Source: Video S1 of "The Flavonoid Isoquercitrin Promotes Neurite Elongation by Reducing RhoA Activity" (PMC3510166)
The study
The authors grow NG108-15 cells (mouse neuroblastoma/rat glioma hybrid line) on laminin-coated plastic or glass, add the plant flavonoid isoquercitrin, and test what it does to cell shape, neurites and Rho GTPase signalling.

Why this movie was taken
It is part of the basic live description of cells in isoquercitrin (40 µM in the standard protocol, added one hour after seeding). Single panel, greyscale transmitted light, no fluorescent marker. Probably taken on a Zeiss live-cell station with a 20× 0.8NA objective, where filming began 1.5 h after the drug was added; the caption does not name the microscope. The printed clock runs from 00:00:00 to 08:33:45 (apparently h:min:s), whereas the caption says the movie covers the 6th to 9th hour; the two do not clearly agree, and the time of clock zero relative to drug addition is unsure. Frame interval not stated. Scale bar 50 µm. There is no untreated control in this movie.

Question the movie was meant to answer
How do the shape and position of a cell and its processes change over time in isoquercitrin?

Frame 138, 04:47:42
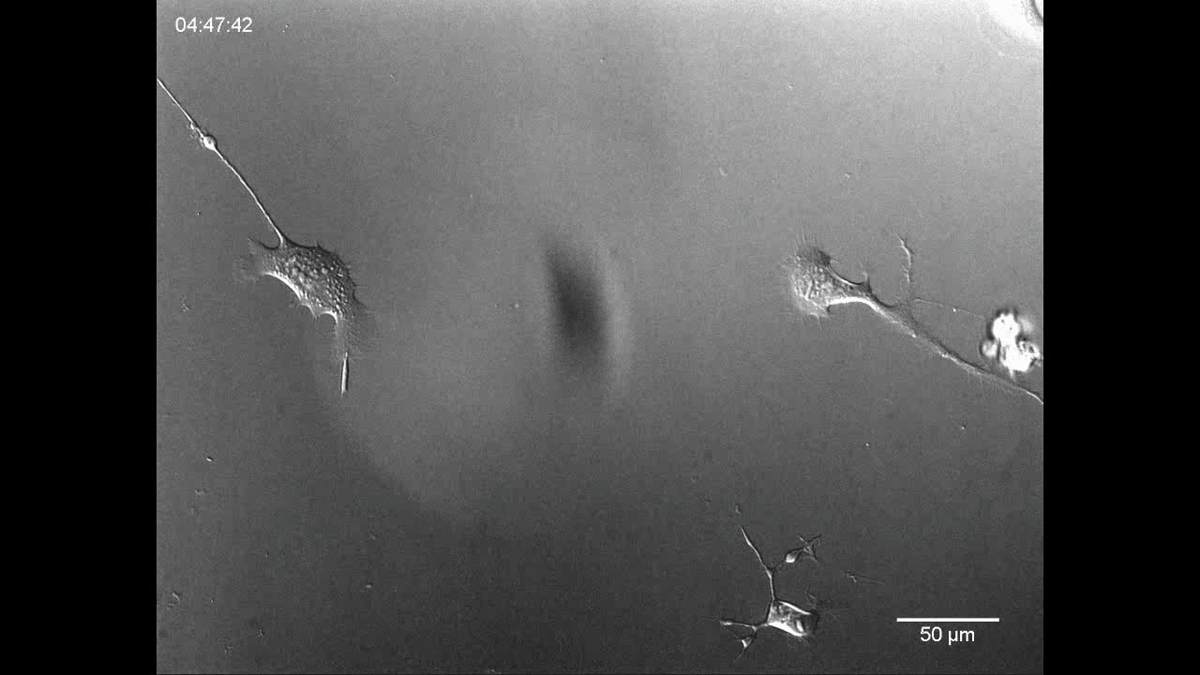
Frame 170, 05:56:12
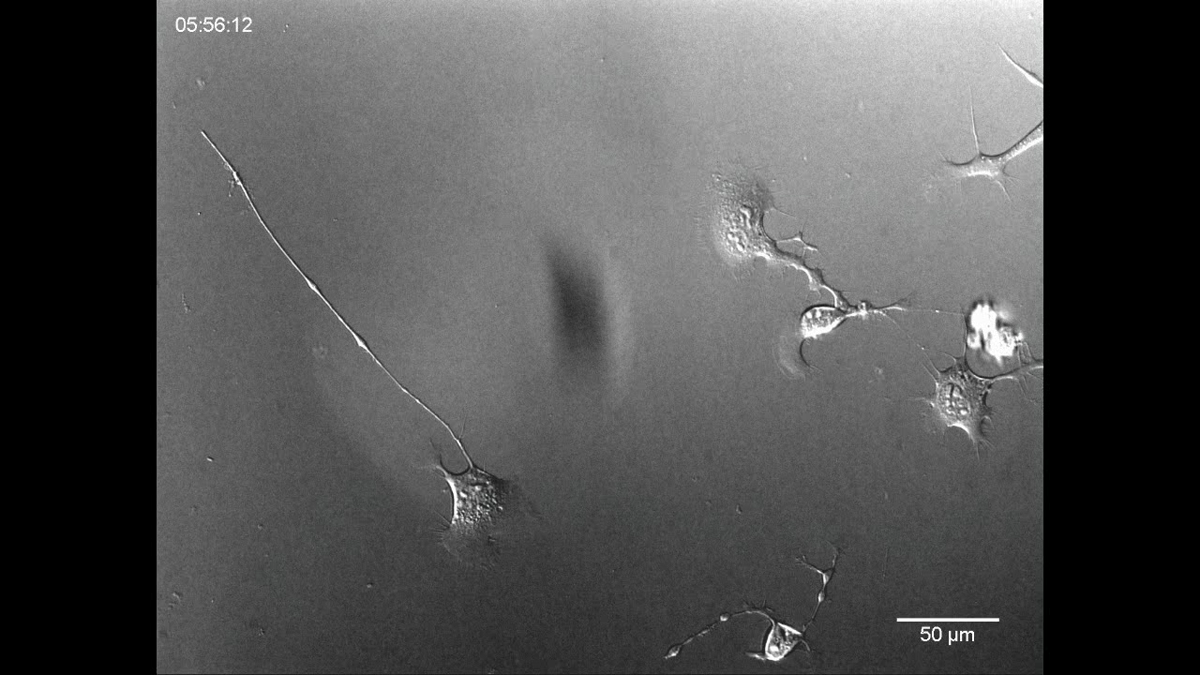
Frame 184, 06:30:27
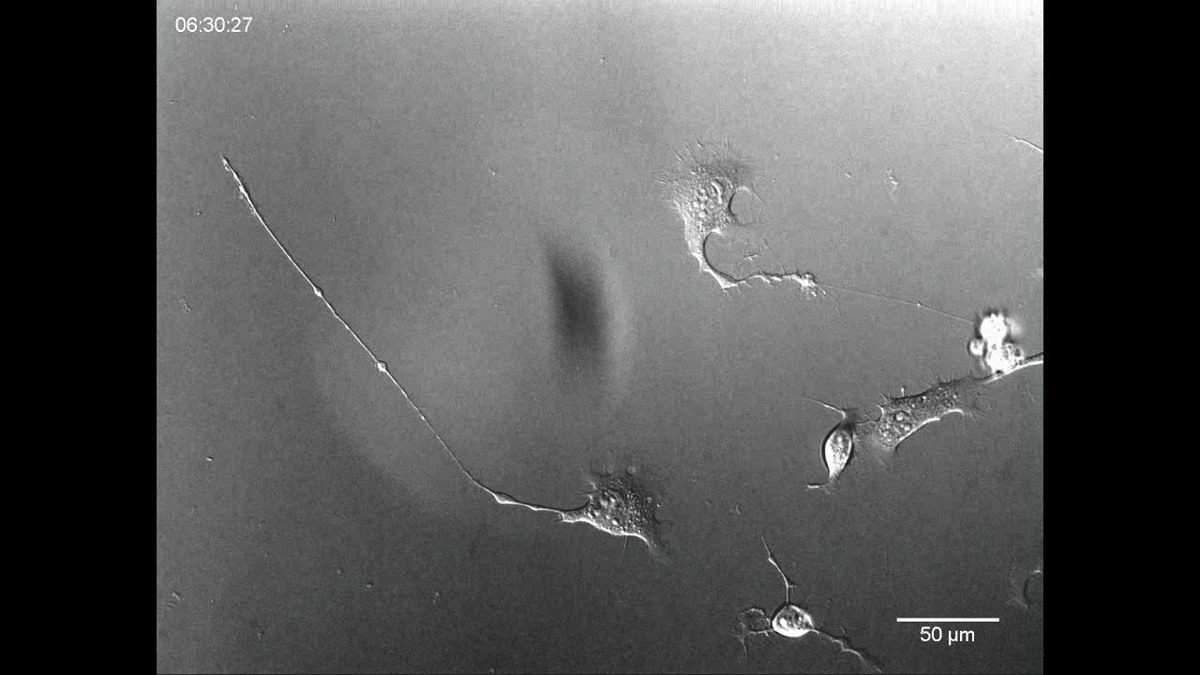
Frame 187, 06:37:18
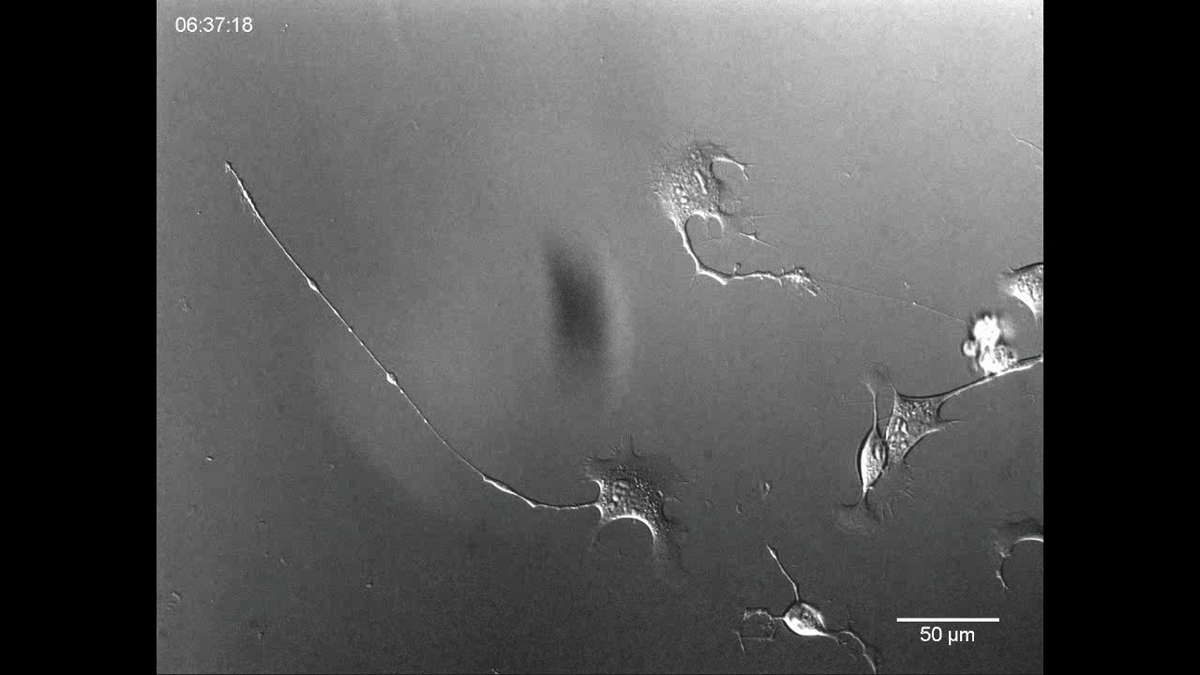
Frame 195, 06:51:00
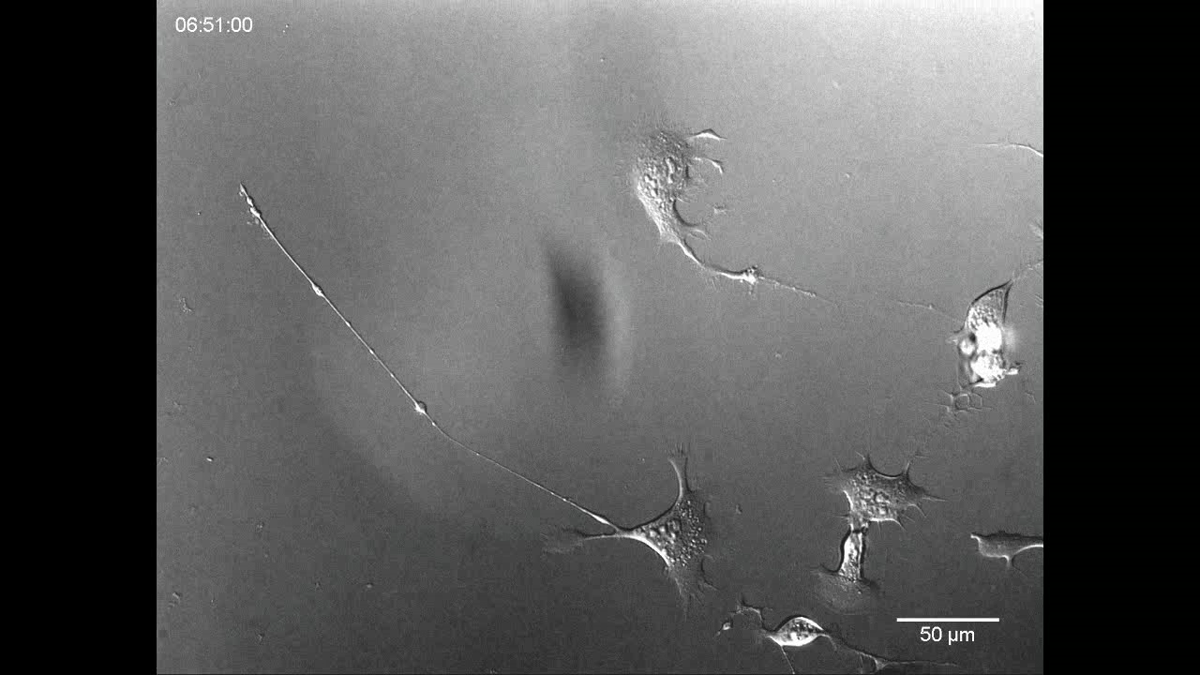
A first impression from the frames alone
A migrating soma draws out a tail of more than 400 µm that keeps a smooth curve, with stretching limited to the soma end. Seen: the far tip slips little or holds while the soma crosses the field. The tail grows from about 210 µm (05:56) to 300 µm (07:18) and at least 420 µm (08:20). The large mid-shaft swelling moves somaward until about 07:45, then stays put while the soma advances another 60 µm or so. Beads nearer the soma keep moving, by less the farther away they are. Established: in axons, substrate adhesion dissipates pulling force with distance. Inference: the older shaft changes from sliding to being mechanically decoupled, so the process lengthens beside the soma rather than at its tip, the reverse of growth-cone towing. The tail also keeps a smoothed record of the soma's path. It is unclear how volume, membrane and microtubules are supplied at this rate. It is one cell with no control, so a drug effect cannot be claimed.

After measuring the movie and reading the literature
Migrating cell stretches its tail near the body
In one crawling nerve-like cell, the tail tip stays stuck while the tail lengthens to about 450 µm; by the end the part nearest the cell body moves fastest, the middle is nearly at rest, and two marks in the older far part drift slowly back toward the tip.

What cannot be tested comes first. This is one tail in a label-free movie. There is no marker fixed to the shaft, no force or adhesion measurement and no cut, so stretching, tension and adhesion are inferences; swelling flow could not be checked in any of the five other movies opened.

A migrating NG108-15 cell leaves a long tail behind it. That is the source paper's own message: the process is pulled out as the cell migrates with its tail adhered, and the tip slips, then sticks. Figure 1 shows this very cell. The question is whether stretching is confined to the soma end.

I traced the tail in 24 distinct images between 05:56 and 08:34. Good background specks moved no more than a pixel. The tail grew from 212 to about 454 µm; its tip slipped about 40 µm by 07:18 and then held.

In the final 48 minutes the claim holds in outline. Of 11 swellings, the one nearest the soma moved at 0.99 µm/min, those at 279 to 309 µm from the tip at 0.2 to 0.6, and those at 169 to 249 µm hardly at all. The bend crept only about 4 µm. The simplest reading is a viscous thread towed over a sticky surface, so that pull fades within tens of µm. The same physics is described for axons pulled at the growth cone (PMC2975647), and axon extension by a departing cell body is known in zebrafish (PMC5561127).

Several results go against a clean version. Swellings at 279 and 309 µm slow but do not stop, at equal late speeds, so a marching arrest is not established. Two of 11 marks, at 86 and 114 µm, drift toward the tip and a doublet near the tip drifts somaward. A passive thread pulled from one end cannot do this: either these are cargo, or the distal shaft contracts. Between 06:51 and 07:18 the links between images are ambiguous. The tail does not keep the soma's path; new shaft swept sideways about 23 µm, and some early length came through mergers with side processes. In the second tail of this movie the tip slipped near the end, so a held tip is 1 of 2.

One cell in the isoquercitrin movie lengthens a similar tail, and long processes occur also in the control, so no drug effect follows. I rate this a new case of known axon mechanics. What is left as new is a velocity profile along one soma-towed tail, and an unexplained reversal of two distal marks.

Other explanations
1. Swellings are moving cargo or cytoplasm, not shaft markers (about 50% for the distal movers; about 20% as the full account). For: marks at 86, 114 and 37 µm move on an otherwise quiet shaft. Against: from 212 to 332 µm speeds rise broadly with nearness to the soma. Untested: needs bleach marks.

2. Pay-out of new process at the soma, no stretching (about 20% alone; likely contributes). For: the gap from the last swelling to the soma roughly doubles, 50 to about 100 µm. Against: the 309 to 332 µm pair also separates, about 19 to 37 µm. Both probably act.

3. Active contraction of the distal shaft, added to towing (about 20%). For: 3 marks converge on about 64 µm. Against: one tail, few marks, no shaft marker, and cargo explains it equally well. Untested.

4. Tip-led growth: excluded for this tail after 07:18, the tip being still.

5. Drift, repeated frames or tracing error: specks fixed, repeats removed, lab-frame positions agree. Tip error of about 2 µm cannot give the 20 µm late drift at 86 µm. Linking error is a live problem for 06:51 to 07:18 only.

6. Mergers with side processes: real at about 06:03 to 06:30 and 06:51 to 07:11; early lengths are unreliable, the late interval is not affected.

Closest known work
Nearest: PMC3510166 (source, opened): same cell, same pull-out, same slip-then-stick tip. Differs: no measurement along the shaft.

PMC2975647 (opened): sensory axons lengthen by stretching; substrate friction dissipates tension, giving a velocity profile of docked mitochondria. Same fall of motion with distance from the puller. Differs: puller is a growth cone or needle; the quoted profile has one sign.

PMC5561127 (opened): zebrafish olfactory axons form by 'retrograde extension', cell bodies moving away from anchored tips, with stretching first and added material later. Same geometry. Differs: in vivo, soma moved passively, no shaft marks tracked in the passages read.

PMC11524947 (opened): active-fluid model joining crawling, neuronal migration and axon outgrowth; adhesions make flow fall with distance.

Search results only, not opened: PMC5544698 (bulk translocation), PMC3522597 (elongated tails).

Left as new: a velocity profile along one soma-towed tail, and tipward drift of 2 distal marks of unknown cause.

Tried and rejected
- Stage drift and repeated frames: rejected by speck tracking and clock-based image selection.
- Tail as a record of the soma's path: rejected; it cut the corner by about 23 µm.
- Clean sequential arrest: withdrawn; marks at 279 and 309 µm slow but do not stop.
- Distal marks overtaking the big swelling at 06:51 to 07:18: withdrawn as link-ambiguous.
- Shaft width or volume balance: not measured; DIC contrast is not thickness.
- Replication of bead flow: not possible in the Cell-IQ movies; the second S1 tail's beads were not tracked.
- Drug effect: untestable from one cell.

